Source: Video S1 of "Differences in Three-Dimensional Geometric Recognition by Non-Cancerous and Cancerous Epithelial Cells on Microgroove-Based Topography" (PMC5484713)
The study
The authors film non-cancerous and cancerous human cell lines on moulded silicone (PDMS) surfaces carrying microgrooves, and measure cell speed and persistence (distance travelled before a change of direction of more than 90 degrees) on flat areas and at the groove walls, to test how cells respond to three-dimensional geometry.

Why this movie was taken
It shows the untreated, non-cancerous breast epithelial line MCF-10A, to be compared with other lines filmed in the same way. Single-panel, transmitted-light greyscale time-lapse at 10x, with no fluorescent marker. The PDMS is coated with fibronectin; the standard grooves are 100 µm wide and 40 µm high. No clock, scale bar or labels are visible in the frames shown; the long dark horizontal lines are presumably the groove walls, and the movie does not mark which bands are groove floor and which are top plateau. One frame every 5 min, 109 frames, stated as 545 min in total (540 min from first to last frame); played at 20 frames/s.

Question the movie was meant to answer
How do MCF-10A cells move and what shape do they take on the microgroove surface, including when they meet a wall?

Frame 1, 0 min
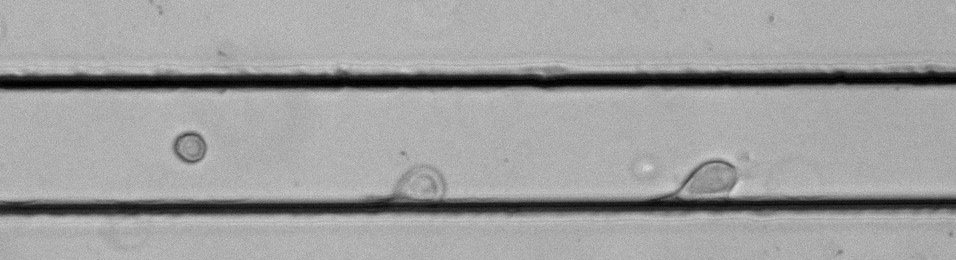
MCF-10A cells are non-cancerous breast epithelial cells, filmed here sparsely enough that most of what each one does should reflect its contact with the substrate rather than with neighbours. On fibronectin, integrins bind the coating and connect it to actin. Arp2/3-driven actin branching pushes out a broad lamellipodium, new adhesions hold it, and myosin II contraction pulls the rear forward. Known from other work, cells on flat surfaces turn often, whereas edges and ridges can align adhesions and stress fibres and so guide movement. The experiment asks whether a wall blocks, turns or guides such a cell, judged by speed and persistence.

At the start, the three clear cells are in different adhesion states. One, alone between the walls, is compact and round with no visible protrusion, so it is probably weakly attached, newly settled or, less likely, in mitosis. A second sits against a wall, its rounded body partly ringed by a fainter margin that may be thin lamella or out-of-focus cell edge. The third is already polarised: a broad body extends away from the same wall, while a tapered process runs back along it, suggesting adhesion there. A single frame cannot show which end leads, and the close-up covers mostly empty substrate.

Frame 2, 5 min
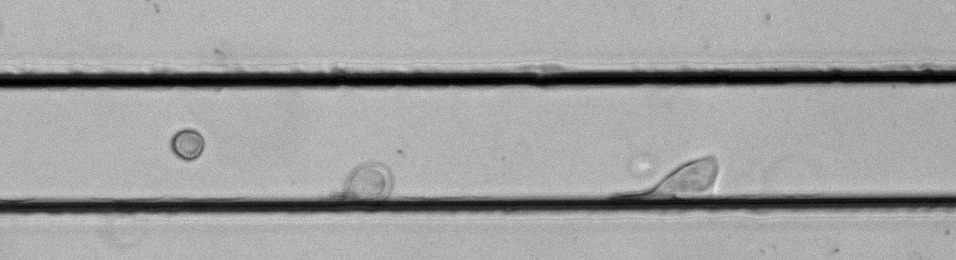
Both wall-contacting MCF-10A cells are moving the same way along the wall, each with a low process in front. In the polarised cell this settles which end leads: the tapered process has advanced about 30 µm (if the walls are 100 µm apart), while the bulky rear has followed by only about half that, so the cell has lengthened. Probably actin assembly extends the front and new fibronectin adhesions hold it along the wall, while actomyosin contraction and rear release lag behind.

The rounder cell shows that a spread body is not needed for travel. It has moved nearly 40 µm in 5 min, fast for an epithelial cell, yet keeps its rounded shape behind its short wall-hugging process. Passive rolling is possible, but the forward process favours crawling. The isolated round cell stays put relative to nearby debris, arguing against general drift. Wall contact may therefore promote movement, though these cells also differ in how well they are attached.

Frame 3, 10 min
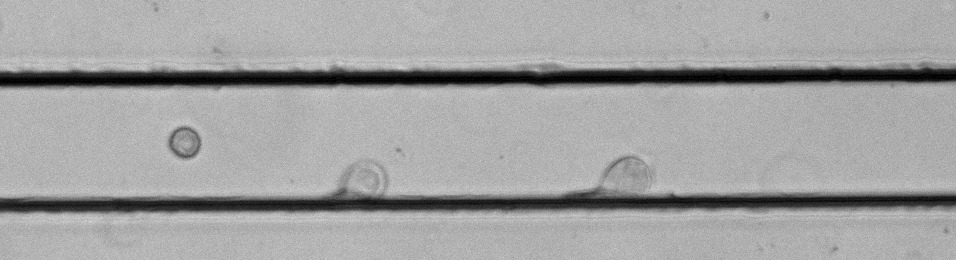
The polarised MCF-10A cell has completed the lagging half of its step: its rear has released and caught up. The rear moved about 50 µm along the wall while the front process advanced roughly 35 µm, so the cell shortened from about 85 to 65 µm and its angular body rounded into a dome. A small dark spot on the wall beneath the cell at 5 min has stayed put and now lies behind it, confirming real travel. Probably rear adhesions gave way under actomyosin tension, and the stretched membrane and cortex recoiled while the front stayed anchored. In this step, then, front extension and rear retraction peak at different times.

The other wall cell has almost stopped: allowing for slight image drift, its body barely moved, though its low process reached a few micrometres further. So wall contact alone does not sustain fast movement; this cell may be building grip before its next advance. The isolated round cell remains unspread and still.

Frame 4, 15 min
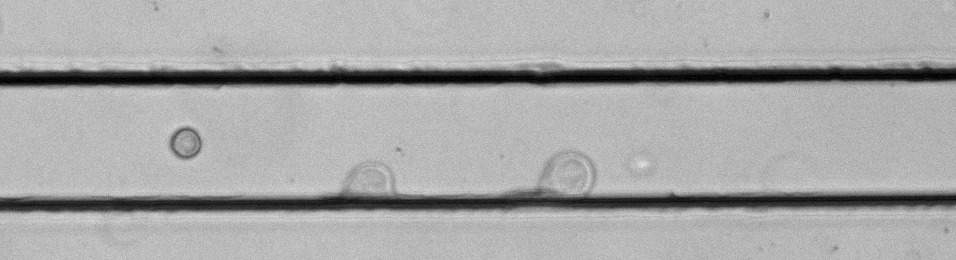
The polarised MCF-10A cell is now gliding along the wall rather than stepping. Its low front process and domed body have each advanced about 45-50 µm in the same direction, near 10 µm/min, while its length hardly changed. Probably actin-driven protrusion along the wall, turnover of weak rear adhesions and myosin contraction are balanced, so the rounded body is carried behind a short gripping front. That speed is far above reported MCF-10A averages, about 0.6 µm/min on flat PDMS and 1.6 µm/min along vertical groove walls (PMC7145876), and the gap to the cell ahead has nearly halved.

The body's outline, sharp and dark at first, has softened into the double rim seen on the other wall cell, while the isolated cell stays sharp. So the body has probably let go of the open surface and now hangs on the wall at a different height, which would remove a brake on its front.

The other wall cell has not advanced. Its dome has become slightly lower and wider at its base, perhaps because it is spreading on the wall. The isolated cell stays round, so movement still occurs only at the wall.

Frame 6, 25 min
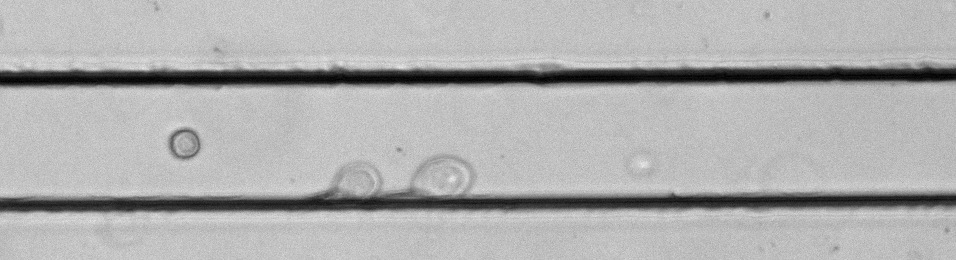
The faster MCF-10A cell keeps gliding and speeds up: its body covers about 40 µm, then nearly 60 µm, along the wall in successive 5 min steps, always behind a low process. Sustained protrusion and grip along the wall probably pull a weakly held body forward. In the second step the body becomes longer and lower, perhaps stretched by traction from the front. About 100 µm without a turn is strong persistence for this one cell.

This cell is the follower, and its process now reaches, or nearly reaches, the rear of the cell ahead. Many epithelial cells repolarise on contact, but neither cell shows that yet.

The cell ahead creeps the same way at about 1 µm/min. Its rear had already begun to move before the follower came close, so pushing is not needed to explain it. Its body has narrowed and its front process thickened, which argues against my suggestion that it was spreading. The isolated cell remains round and still.

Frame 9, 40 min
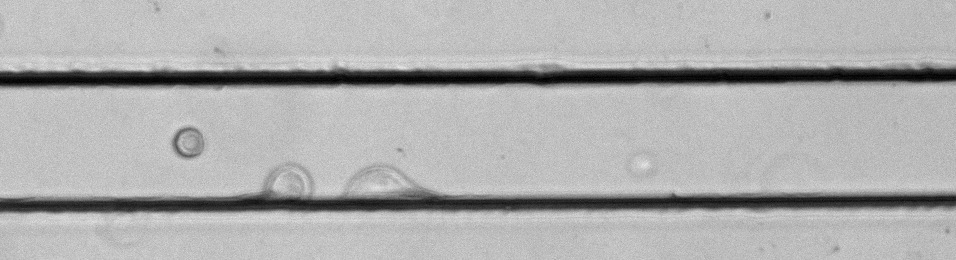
The two MCF-10A cells have collided, and the follower has turned back, much as in contact inhibition of locomotion known from other cells. Its body meets the rear of the cell ahead by 30 min, and over the next 5 min it slows from about 10 to 4 µm/min, matching its neighbour. Before they part, it extends a thin process from its former rear. By 40 min this has thickened into a new front, the body has flattened toward it, and the old front has withdrawn. Probably contact signalling, perhaps through cadherins or Eph receptors, suppresses Rac there and lets actin assembly dominate at the free end.

This reversal ends a run of over 200 µm, but the cell stays on the wall, so the wall sets its axis and the neighbour probably its direction.

The cell ahead speeds up to nearly 4 µm/min without turning. It keeps that pace after separation, so pushing alone cannot explain it. About 25 µm now separates them, so no lasting junction formed. The isolated cell remains round and nearly still.

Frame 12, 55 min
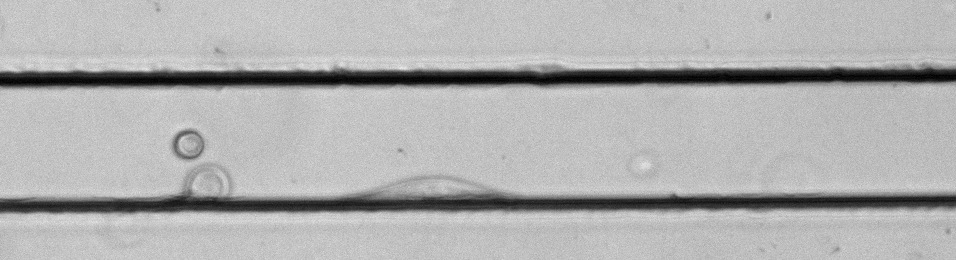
The reversed MCF-10A cell has lost its single front and now stalls, pulled out along the wall by two opposing ones. It first finishes its turn: by 45 min the rear snaps in and the body rounds up, moving about 35 µm away from its former neighbour. By 50 min a second process has grown roughly 50 µm from that clean rear while the new front also advances, stretching the cell to about 150 µm. By 55 min the body has sunk into a low, nearly symmetric arch and stopped. Protrusion toward the neighbour's side returns once the cells are apart, so any contact suppression was probably brief. Opposing traction and stronger adhesion probably hold the body in place, although spreading before its next move is also possible.

The other wall cell does the opposite: it stays domed behind one short front and glides steadily at 4-5 µm/min, so here a compact, one-fronted shape goes with travel. It now passes close beside the isolated round cell, and neither visibly responds.

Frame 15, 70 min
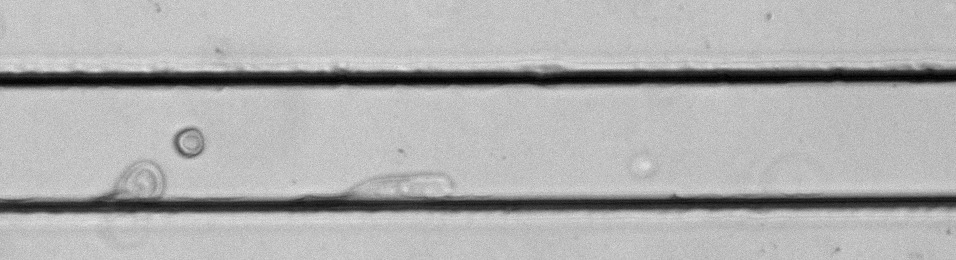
The stalled MCF-10A cell has broken its two-ended tug-of-war in favour of its original direction, back toward its former neighbour. The outcome was not set at once: by 60 min both ends have reached about 30 µm further along the wall, stretching the cell to roughly 200 µm, yet the body barely moves. By 65 min both thin tips have drawn back a little and the arch leans toward the neighbour's side. By 70 min the end pointing away has let go, recoiling about 60 µm into a blunt rear with a faint trace along the wall, perhaps a retraction fibre, while a thin front advances toward the neighbour. This supports opposing traction over simple spreading. Probably adhesions at the losing end failed under myosin tension. The reversal after collision was therefore temporary, though the body has so far shifted only about 25 µm.

The other wall cell passes the isolated round cell without turning, at about 4 µm/min, then slows to 2-3 µm/min as its dome stretches toward its front, perhaps because its rear is releasing more slowly.

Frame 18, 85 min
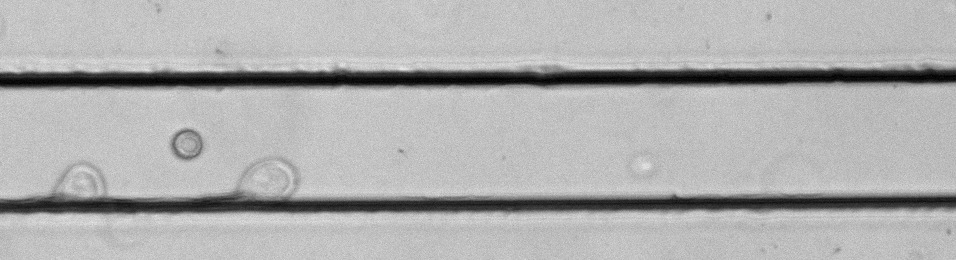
The recovered MCF-10A cell turns its won tug-of-war into travel, rounding up as its losing end is pulled in and gliding back toward its former neighbour. By 75 min its rear has advanced about 45 µm while the front tip hardly moves, so the cell shortens from about 130 to 85 µm: the anchored front holds while myosin tension and cortical recoil probably gather the body. The front then advances about 25 and 50 µm in successive steps. With length now nearly steady, the body moves at 6-8 µm/min and its low arch becomes a tall dome. This second cycle strengthens the link between a compact, one-fronted shape and speed, and about 100 µm of travel confirms that the post-collision reversal was short-lived.

The cell ahead keeps its direction and front process, but slows from about 4 to 2 µm/min, without contact. The gap between them is therefore closing, to about 70 µm from front to rear. The isolated cell remains round and essentially still.

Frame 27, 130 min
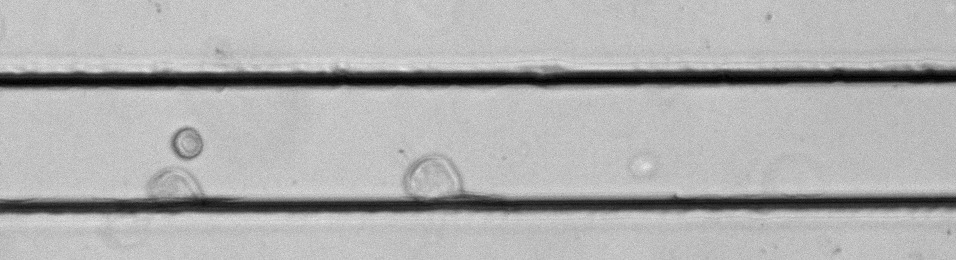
The two MCF-10A cells collide again, and this time both end up reversed. The follower glides in at about 10 µm/min, and by 100 min the two domes are pressed together. While still touching, it already has a new process along the wall from its free side. It then leaves without a visible two-ended stall, compact behind one front, at 6 to 10 µm/min, covering about 240 µm by 130 min. A second reversal at the same neighbour strengthens contact inhibition as the explanation, and shows that the new polarity can persist, unlike after the first collision.

The other cell reverses later and differently. It had already stopped advancing by 85-90 min, before the follower reached it, so contact cannot explain its stall. After separation it flattens into a low arch with processes at both ends by 120 min. By 130 min its old front has withdrawn, and it has moved about 60 µm toward the departing neighbour. Simple repulsion does not predict that direction; a delayed polarity switch, a trail on the wall or some local obstacle ahead could explain it. Both cells stay on the wall.

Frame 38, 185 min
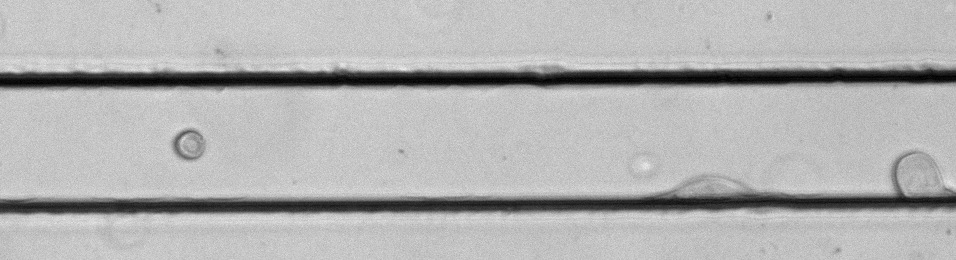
The two MCF-10A cells now travel the same way in tandem along the wall, showing that fast gliding is not peculiar to one cell. The recently reversed cell holds a nearly constant 8 µm/min for 45 min, domed behind a single front, and covers about 370 µm without turning. The cell ahead slows from about 9 to 6-7 µm/min, so their gap closes. Probably the wall fixes the axis while stable front polarity sustains direction; a trail left on the fibronectin could also help.

By 185 min the chasing cell has flattened into a long arch without touching its neighbour, so collision is not required for this shape. At 180 min it still had a steep, clean rear; within 5 min it has put out a new process nearly 30 µm backward, while its front reaches about 20 µm further. It has therefore opened a second, opposing front rather than simply been stretched against an old adhesion. The cell ahead slows to about 3 µm/min while still tall and rounded, so compact shape alone does not ensure speed. The isolated cell remains round and undivided after three hours, making mitosis unlikely.

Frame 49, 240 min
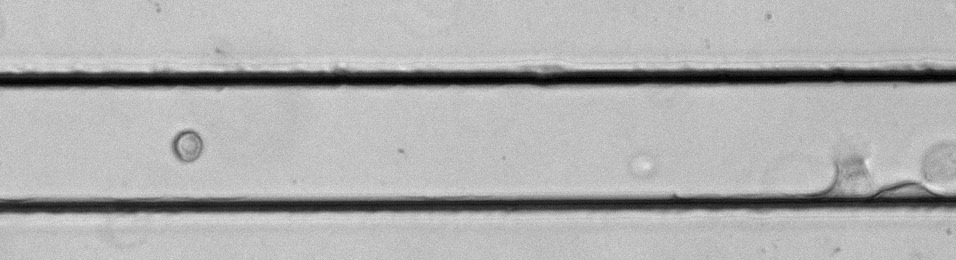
The MCF-10A cell ahead has probably divided, ending its run. By 190-195 min it has lost its front and become a near-perfect sphere, barely moving along the wall. Mitotic rounding, in which adhesions loosen and cortical tension and osmotic pressure rise, would explain this, and its slowing at 185 min now looks like the prelude. At 215 min one sphere is still present; at 220 min two smaller rounded bodies replace it, stacked away from the wall, as expected of daughters about 30 min after rounding. Cleavage falls between frames at the edge of the field, so cells entering from outside remain possible. The sphere would be about 36 µm across if the walls are 100 µm apart, larger than the 18-23 µm reported for mitotic cells including MCF-10A (PMC7539203), so true distances may be smaller.

The chasing cell withdraws its new rear process by 190 min, then glides at about 9 µm/min into the sphere by 205 min. It keeps pressing until about 220 min, but a process already grows from its free side. By 230 min it is moving back along the wall, and by 240 min it stands tall and frayed, with that process leading away from the daughters. So contact did reverse it, only after some 20 min. One probable daughter now lies as a low arch on the wall, the other as a round body behind it.

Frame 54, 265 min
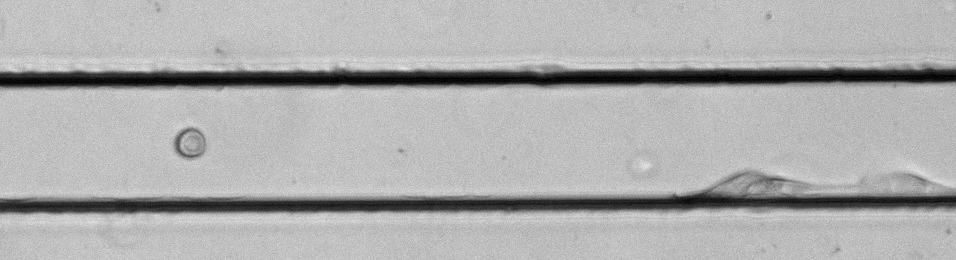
The tall MCF-10A cell is crawling along the wall while a second adhesion away from it acts as a brake. Its wall-hugging front advances about 90 µm in 25 min, nearly 4 µm/min, but its frayed far end stays almost in place about 40 µm off the wall until 260 min. The cell is drawn out obliquely, and its concave free edge straightens into a taut band, probably tensioned by contractile actin cables. By 265 min the far end has let go and the cell has recoiled into a low body on the wall. Cells can therefore grip away from the wall, yet here the wall-bound front wins.

Two rounded bodies lie side by side on the wall behind it at 245 min. This strengthens the case for division, and makes the tall cell more probably the chaser. The nearer body speeds up, elongates and overlaps it by 260-265 min, without reversing. The farther one flattens and creeps at about 1 µm/min, consistent with a respreading daughter. The isolated cell remains round.

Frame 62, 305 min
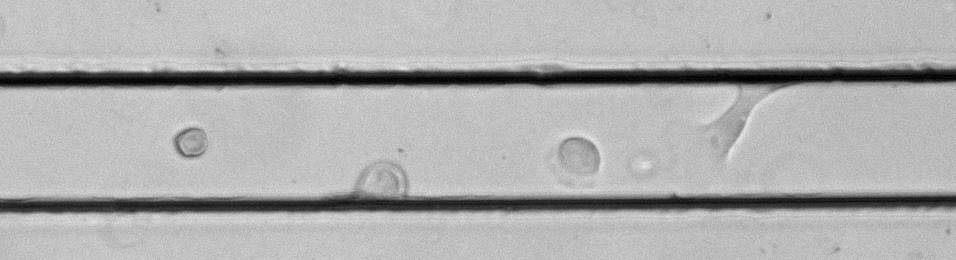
The two probable daughters finish separating and migrate off the wall. From 265 to 285 min a thin, straight strand joins them, tapering from the nearer body, and by 290 min it is gone and both tails have rounded in. It is probably the cytokinetic bridge, with traction pulling it taut until abscission or rupture about an hour after two bodies appeared; a retraction fibre is the alternative. It strengthens the case for division.

Both bodies have left the wall by about 275 min, while still tethered, though the farther one trails a tail to it until 285 min. They travel on open groove surface at about 5 µm/min, the nearer as a broad cell with a faint lamella. This corrects my inference that movement occurs only at the wall. By 300 min the farther one has gripped the opposite wall, which stretches it into a concave-sided shape, while the nearer turns back toward the first wall.

The other cell, probably the chaser, keeps gliding along its wall at about 7 µm/min as a one-fronted dome, covering about 280 µm without turning. The isolated cell becomes slightly angular, perhaps beginning to attach.

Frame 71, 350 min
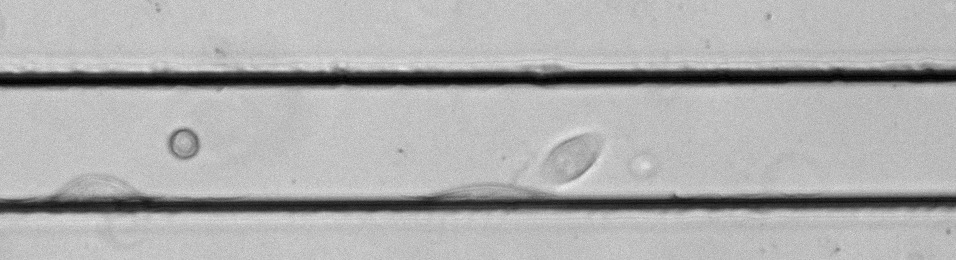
The two walls now have opposite outcomes for the probable daughters: one captures a cell, the other loses one. The nearer daughter first reaches its wall with a thin process; by 330 min the body has followed and rounded against it, then by 340-350 min flattens into an arch about 100 µm long. The farther one stays stretched from the opposite wall until its tail lets go by 325 min. It then crosses the open surface behind a broad, faint lamella at about 5 µm/min, slowing beside its sister. Probably traction from this lamella, plus myosin contraction, outpulls the wall adhesions, so wall grip is reversible.

The chaser passes the isolated cell and adds about 235 µm at 6-8 µm/min, completing a run of about 650 µm since it turned back from the dividing cell. By 350 min it has stalled as a low, two-ended arch with no neighbour in view. It stops on the same stretch of wall where this cell probably stalled at 85-115 min, so a local feature there, or a cell just outside the field, could have stopped it; spontaneous loss of polarity is the alternative.

The isolated cell is round again, weakening my suggestion that it was attaching.

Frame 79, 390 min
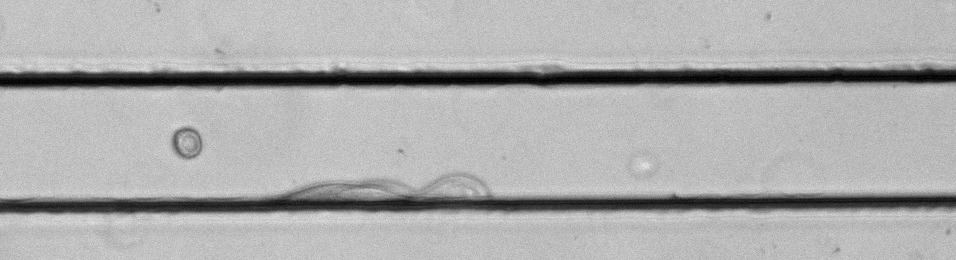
The chaser reverses without a visible collision. Its two-ended arch resolves toward the end that was its rear: by 365 min it is a tall dome behind one low front, and it glides back past the isolated cell at about 6-9 µm/min. Probably the old front's adhesions let go while actin assembly stabilised the opposite end. Polarity may therefore be lost and rebuilt without contact, but this is the second turn at the same stretch of wall, near the edge of the field, so a local obstacle or an unseen cell is not excluded.

The farther daughter reaches the wall beside its sister by 355 min and is seated there by 365 min, so the wall recaptures a cell that had crossed open surface. Both daughters then creep toward the oncoming chaser, which meets the nearer one at about 375 min. By 385 min the chaser has flattened, and by 390 min its free end extends slightly backward, possibly an early repolarisation. The cells overlap in a row, with no clear retreat yet, and their outlines make individual fates uncertain. The isolated cell stays round.

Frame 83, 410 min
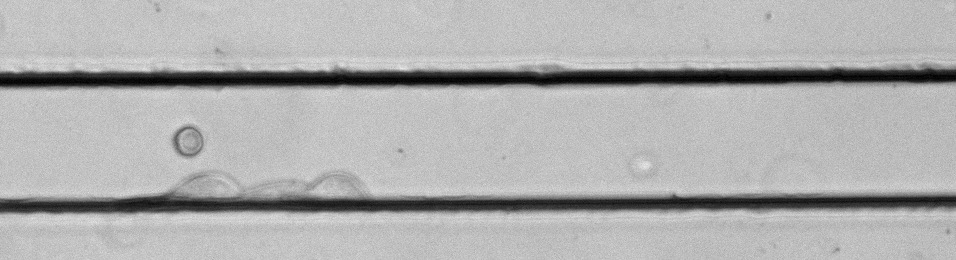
The MCF-10A cells in the row now migrate together along the wall, and the one-sided retreat suggested at 390 min becomes a shared run. For the first 5 min the leading body advances only about 10 µm while the rear dome moves in by about 20 µm. The leading body then speeds up to 5-6 µm/min, and the group covers roughly 90 µm at a nearly constant length. The overlapping arch also resolves into a tall front dome, a low middle body and a compact rear dome, with a dark, thin process reaching ahead along the wall.

If the leader is the chaser, as is likely, its reversal fits contact inhibition: protrusion at the contact is suppressed and the free end becomes the front. The daughters keep the direction they already had. The cells stay touching or nearly so, unlike after the early collisions. Transient cadherin adhesion could couple them, but matched speeds on a shared wall could look the same. The isolated cell remains round as they approach.

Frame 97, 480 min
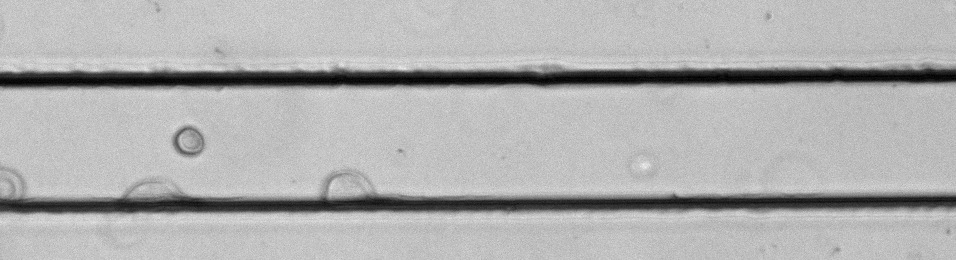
The row breaks up, which shows that the MCF-10A cells were never firmly coupled. They glide together at about 6 µm/min until 420 min, then the leader, probably the chaser, slows and stays almost in place from 435 to 455 min. The two behind, probably the daughters, close up against it, and the rear one reverses first: by 445 min its dome has sunk and a thin process reaches about 45 µm back along the wall. It then moves off at about 3 µm/min, rising to 6 µm/min as it becomes a tall dome again by 480 min.

The middle cell lies low, stretched between its neighbours, until 470 min. By 480 min it has released the leader, domed up and points a process after the rear cell, while the leader glides out of view. Retreat starting at the free end of a crowded row fits contact inhibition, perhaps with weak cadherin junctions pulled apart by opposing traction. Matched speeds on a shared wall now explain the joint run better than lasting adhesion. The isolated cell stays round.

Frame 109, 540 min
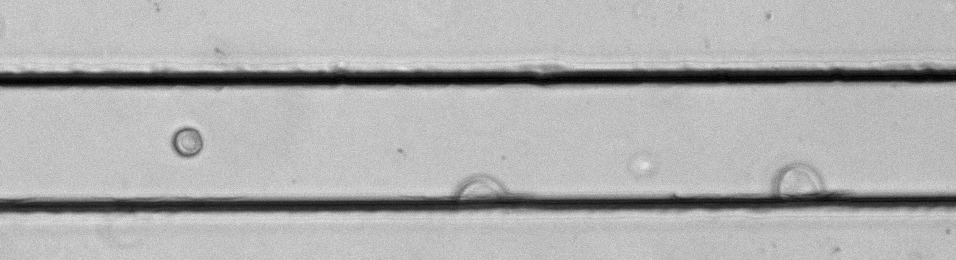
The two MCF-10A cells that left the row, probably the daughters, end the movie as independent one-fronted gliders on the same wall. The first away covers about 360 µm in 60 min at 5-7 µm/min. The second passes the isolated cell and covers about 260 µm at roughly 4 µm/min, so their separation widens from about 155 to 255 µm. Neither turns, so the polarity set as the row broke up persists without contact, and each cell probably powers its own run.

Both carry a domed body behind a thin wall-hugging process. Around 520 min the faster cell's body stands tall and tilted behind a long front, then settles into a rounder dome by 540 min without stopping. Probably traction is concentrated at the wall-bound front, while the weakly held body is hauled along.

In this movie, then, the wall guides long runs, and most reversals follow crowding or collision. The isolated cell stays unspread after nine hours, so it is probably nonviable or unable to attach.

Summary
MCF-10A cells migrate along the groove wall by extending a low, gripping front and hauling a domed body behind it. Probably actin assembly and fibronectin adhesions drive the front, while myosin contraction helps release the rear; in related work focal adhesions cluster at the leading edge of MCF-10A cells on such walls (PMC7145876). From 10 to 25 min one cell glides at about 8-12 µm/min (assuming walls 100 µm apart). It collides at about 30 min, reverses, stalls as a two-ended arch at 55-60 min, then returns to its original direction by 70 min. After a second collision near 100 min it turns back at once and the other cell follows by 130 min, and they travel in tandem. One cell becomes a sphere by 190-195 min and has probably divided by 220 min. The chaser runs into it at 205 min and turns back by 230 min. The probable daughters cross open groove surface between about 275 and 365 min. The chaser stalls at 350 min and reverses without visible collision. A row forms near 390 min, runs together, and breaks up by 480 min. Two cells end as separate gliders. One isolated cell stays round and practically still throughout.

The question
MCF-10A cells that meet a wall usually attach to it and follow it, mostly as compact domes behind one thin front (130, 540 min). They travel at roughly 4-10 µm/min, with three runs of about 650 µm, close to the length of the field. Between runs they stretch into low, often two-ended arches (55, 350 min). Walls do not trap them: probable daughters leave, crawl as broad or spindle-shaped cells, and are recaptured (275-365 min). The movie answers the question clearly for shape and guidance in this field, but only partly overall. It follows few, related cells, some identities are uncertain, flat-area movement is brief, and groove floor is unmarked. Speeds rest on an assumed scale that is probably too large, since the dividing cell would be about 36 µm across. They also exceed the averages of about 1.6 µm/min along vertical walls and 0.6 µm/min on flat PDMS in related work (PMC7145876).

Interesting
Shape tracks motility state. Domes usually glide and two-ended arches stall, then one end lets go and recoils (65-75, 350-365 min). At 60 min both ends lengthened while the body stood still, so competing fronts probably pull against each other. I am fairly confident of the pattern, less of the mechanism, since a tall dome also slowed at 185 min, though that was just before rounding. Imaging actin and paxillin, with traction measurement and myosin inhibition, would test it. In related work blebbistatin made MCF-10A cells faster and more persistent but seemed to slow rear detachment (PMC7145876), so myosin may limit as well as help.

Collisions often precede reversal (30-40, 100-130, 205-230 min), which suggests contact inhibition of locomotion and agrees with a report that normal cells follow such walls until they collide or enter mitosis (PMC7145876). Confidence is moderate. The delay ranged from minutes to over 20 min, and one reversal had no visible collision. Stalls at 85-115, 340-350 and 430-460 min, probably of the same cell, fell on the same stretch of wall near the field edge, so a local wall feature or an unseen cell may also turn cells. Many tracked collisions, a wider field, Rac reporters and blocking of E-cadherin or Eph signalling would test it.

The probable daughters leave the wall about 50 min after division, while still joined by a strand. Division may reset adhesion and polarity, temporarily freeing cells from wall guidance. Confidence is low, with one probable division and cleavage unseen. Labelled histone and adhesion markers could compare wall exit after many divisions with exit by non-dividing cells.

